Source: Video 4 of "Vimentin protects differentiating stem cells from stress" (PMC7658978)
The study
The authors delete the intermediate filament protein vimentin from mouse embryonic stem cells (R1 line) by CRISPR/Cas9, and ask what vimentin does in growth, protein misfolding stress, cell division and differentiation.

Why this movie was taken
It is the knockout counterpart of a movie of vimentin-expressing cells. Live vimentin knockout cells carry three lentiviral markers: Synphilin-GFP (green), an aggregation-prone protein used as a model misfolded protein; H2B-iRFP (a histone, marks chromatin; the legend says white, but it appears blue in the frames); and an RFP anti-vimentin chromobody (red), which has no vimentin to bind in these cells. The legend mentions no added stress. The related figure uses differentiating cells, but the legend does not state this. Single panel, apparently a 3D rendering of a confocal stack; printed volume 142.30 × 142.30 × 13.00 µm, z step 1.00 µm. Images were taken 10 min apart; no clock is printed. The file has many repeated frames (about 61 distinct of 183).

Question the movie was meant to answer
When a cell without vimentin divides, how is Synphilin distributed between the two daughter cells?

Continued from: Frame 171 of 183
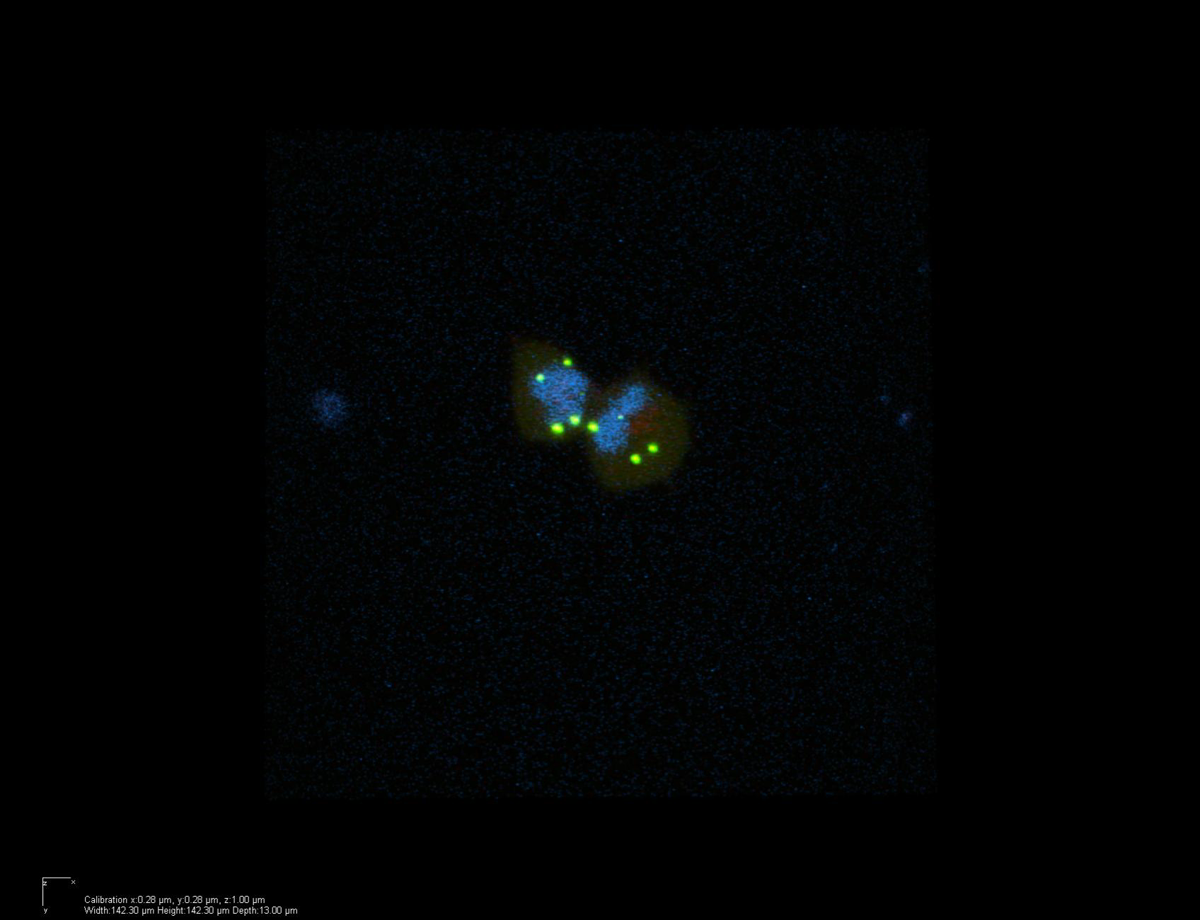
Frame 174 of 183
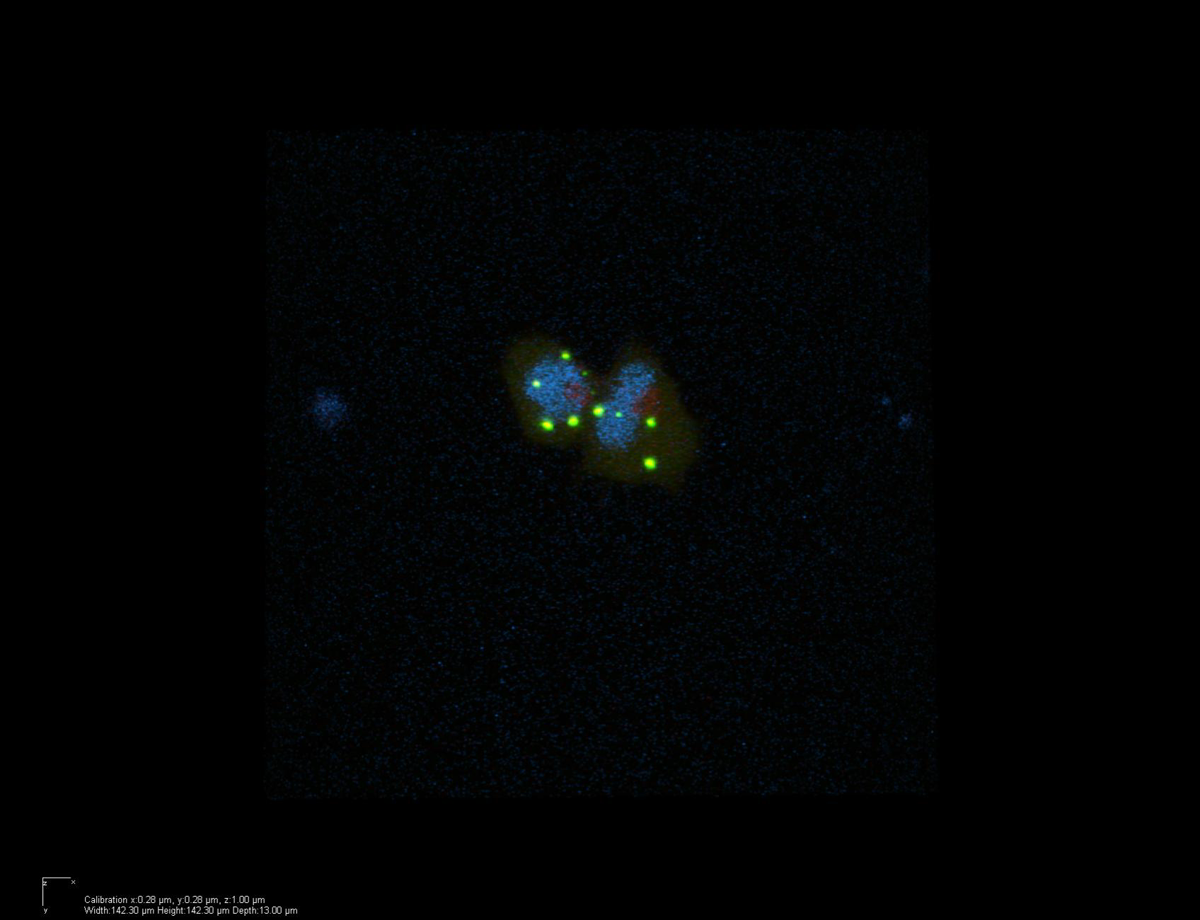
The two daughters continue to exit mitosis, and each keeps its inherited Synphilin. The counts hold at four bright foci in the smaller daughter and three plus a small one in the larger, which supports sharing. Two faint specks also appear beside the smaller daughter's nucleus, facing its sister; they may be new aggregates or foci entering the imaged depth.

H2B spreads into a rounder, smoother nucleus in the smaller daughter, while the other's narrow bar widens but stays bilobed, as expected when chromatin decondenses and rebuilt envelopes import protein. The larger daughter also spreads outward into an angular edge.

In that daughter, a pair of foci separates from about 4 to 9 µm. One moves roughly 5 µm toward the nucleus and chromobody patch, perhaps by renewed dynein transport, though spreading could contribute. That patch becomes more distinct, and a similar one now re-forms in the smaller daughter, facing its sister. One patch per daughter would fit centrosome-Golgi regions, but neither gathers the Synphilin into one deposit.

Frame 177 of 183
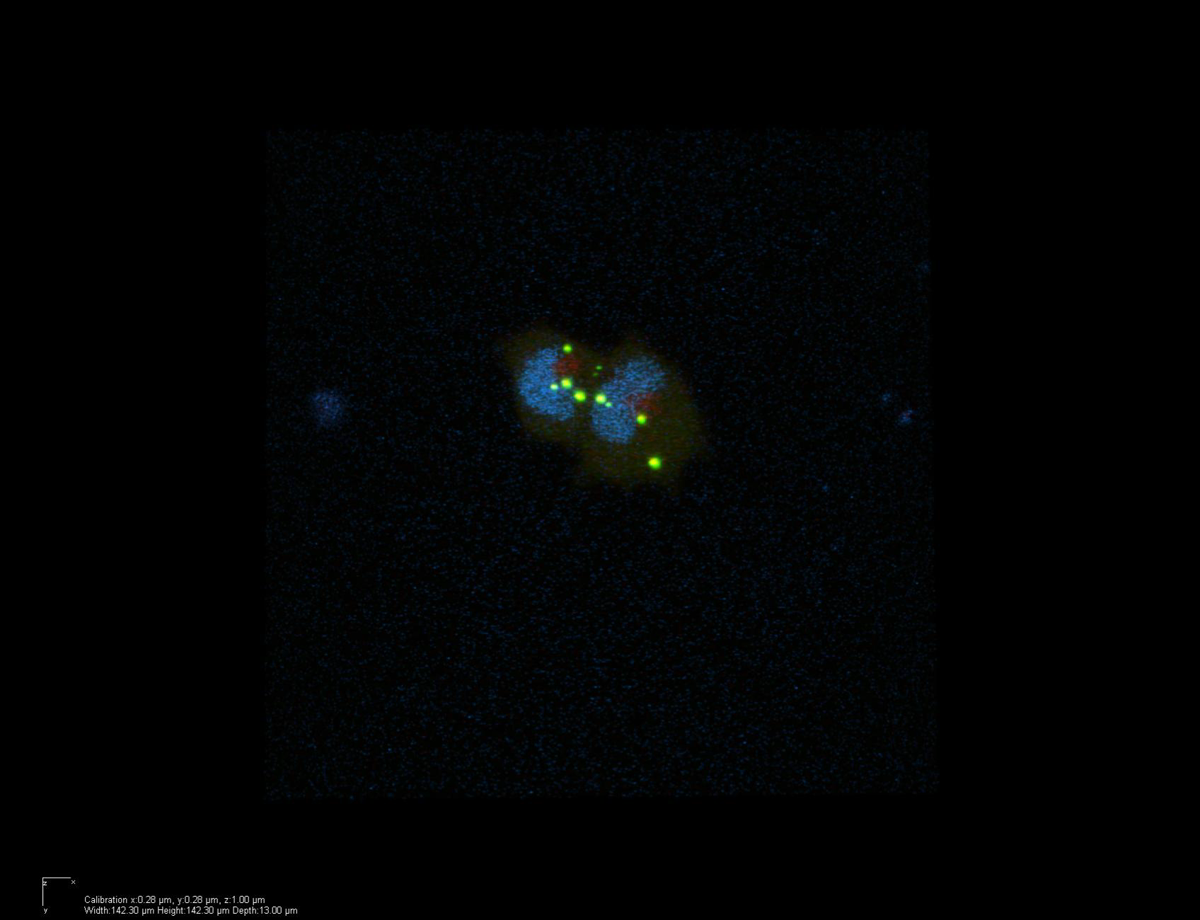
The daughters now draw Synphilin toward their centres, most clearly in the smaller one. Within 10 minutes three of its bright foci close from a spread of about 11 µm to 6 µm, lining up on the nuclear side facing its sister, with the nearest about 4 µm from the chromobody patch. The patch also shifts by about 6 µm, so some cytoplasmic or nuclear rotation is likely. Because the foci converge, rigid turning is not enough, and renewed dynein transport probably contributes. This weakens my view that the patch region gathers no Synphilin, though the foci remain separate.

In the larger daughter, one pair narrows to about 2 µm and another focus moves inward, but an outlying focus barely moves. Both H2B-marked nuclei now curve around their patches, supporting centrosome-Golgi regions pressing on rebuilding nuclei.

Four foci per daughter still indicate sharing. The two faint specks now lie between the daughters, so I can no longer assign them to the smaller one.

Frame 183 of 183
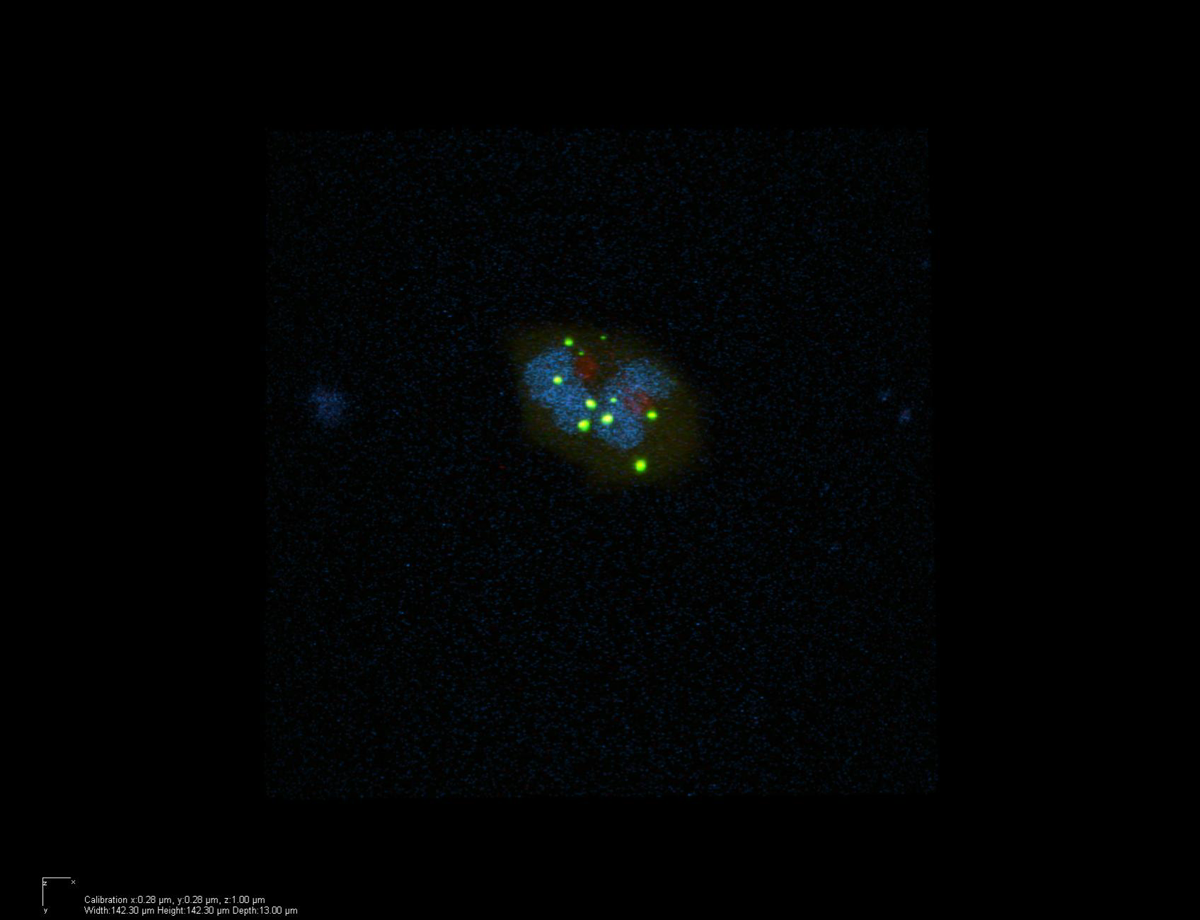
The daughters re-spread against each other and enter early G1, each still carrying several Synphilin deposits. Over 20 minutes the notches between them fill, leaving one oval outline around two uncondensed, closely apposed nuclei. Cadherin adhesion probably holds them together; fusion back through an unsealed bridge is less likely after their clear separation, but no membrane marker excludes it.

The inward gathering I described does not last: in the smaller daughter the three foci spread again, from about 6 to 11 µm, and a pair in the larger touches and then parts. Intermittent transport or cytoplasmic and nuclear movement fits better than steady delivery to one aggresome. The smaller daughter's chromobody patch becomes rounder, and one faint speck nears it, but no bright focus joins.

About four foci per daughter remain the best count, though those at the unseen border are uncertain. This vimentin-lacking cell therefore shared Synphilin between both daughters; whether vimentin loss caused that needs the vimentin-expressing movie and more divisions.

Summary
Without vimentin, this cell gathered misfolding-prone Synphilin into several deposits around its nucleus and then divided while carrying them. At 0 h Synphilin was only a cytoplasmic haze. Weak puncta appeared by about 0.5 h, and by 4.5 h about nine bright foci lined the interphase nucleus. Their growth and inward movement suggest continued capture of soluble Synphilin, some local merging and transport, possibly by dynein, but they never formed one dominant aggresome. At about 7.5 h H2B showed chromosome condensation. The cell then rounded up, the chromobody patch dispersed, and by about 8 h the chromosomes approached a plate, with the brightest Synphilin foci on opposite sides. The plate rocked one way and back before anaphase at about 8.8 h, and two daughter bodies were apparent 10 minutes later. By about 10 h the daughters had flattened against each other with uncondensed nuclei, each holding several Synphilin foci. Aggregates therefore persisted through mitosis and most likely travelled with the cytoplasm around them.

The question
Synphilin went to both daughters, in roughly similar numbers of foci. The movie answers this clearly for this cell, but only partly for vimentin-lacking cells in general. Frame 146 shows bright foci on both sides of the chromosomes, frame 168 shows two bright foci in each separate daughter, and frames 171-177 show about four in each. The one-sided look at frame 165 was probably foci outside the imaged depth. Frame 183 is less certain because the daughters' border is unseen. The summed displayed brightness of the foci is also similar in the two daughters, within about 10%, but the brightest foci saturate, so equal mass is not shown. In the companion movie of vimentin-expressing cells (Supplementary Video 3), a cell instead carries one large Synphilin deposit beside its nucleus, within vimentin, and only one daughter shows it after division. The contrast fits a role for vimentin in gathering the load into one inheritable piece, but one division of each kind cannot prove it. Other cells can also form dispersed aggregates without a vimentin cage although they have vimentin [PMC2576168].

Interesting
First, most chromobody is spread through the cytoplasm, yet it also forms a patch although vimentin is absent, loses it in mitosis and regains one per daughter, beside the indented nuclei. It may mark the centrosome-Golgi region, or be chromobody accumulating there. The pattern is clear, its identity a guess. Golgi and pericentrin staining, with an RFP-only control, would test it.

Second, visible condensation to anaphase takes roughly 80 minutes, the plate rocks by tens of degrees, and an H2B arm projects from it toward an aggregate until just before anaphase. Another vimentin knockout cell, in Supplementary Video 5, goes from visible condensation to anaphase in about 20-30 minutes, so vimentin loss alone is probably not enough to slow mitosis. Aggregates could impede alignment: in other cells, those with multiple scattered inclusions were found mostly in early mitosis [PMC1750924]. Light damage is another possibility. I have low confidence in any cause. Timing many divisions with and without vimentin, Synphilin and strong illumination would separate them.

Third, aggregates appear soon after imaging starts, with no stress mentioned, and touching foci often part again. Illumination or Synphilin expression could trigger aggregation, and the foci may be solid-like; both are moderately uncertain. Testing would need varied light dose, unimaged controls and photobleaching recovery.

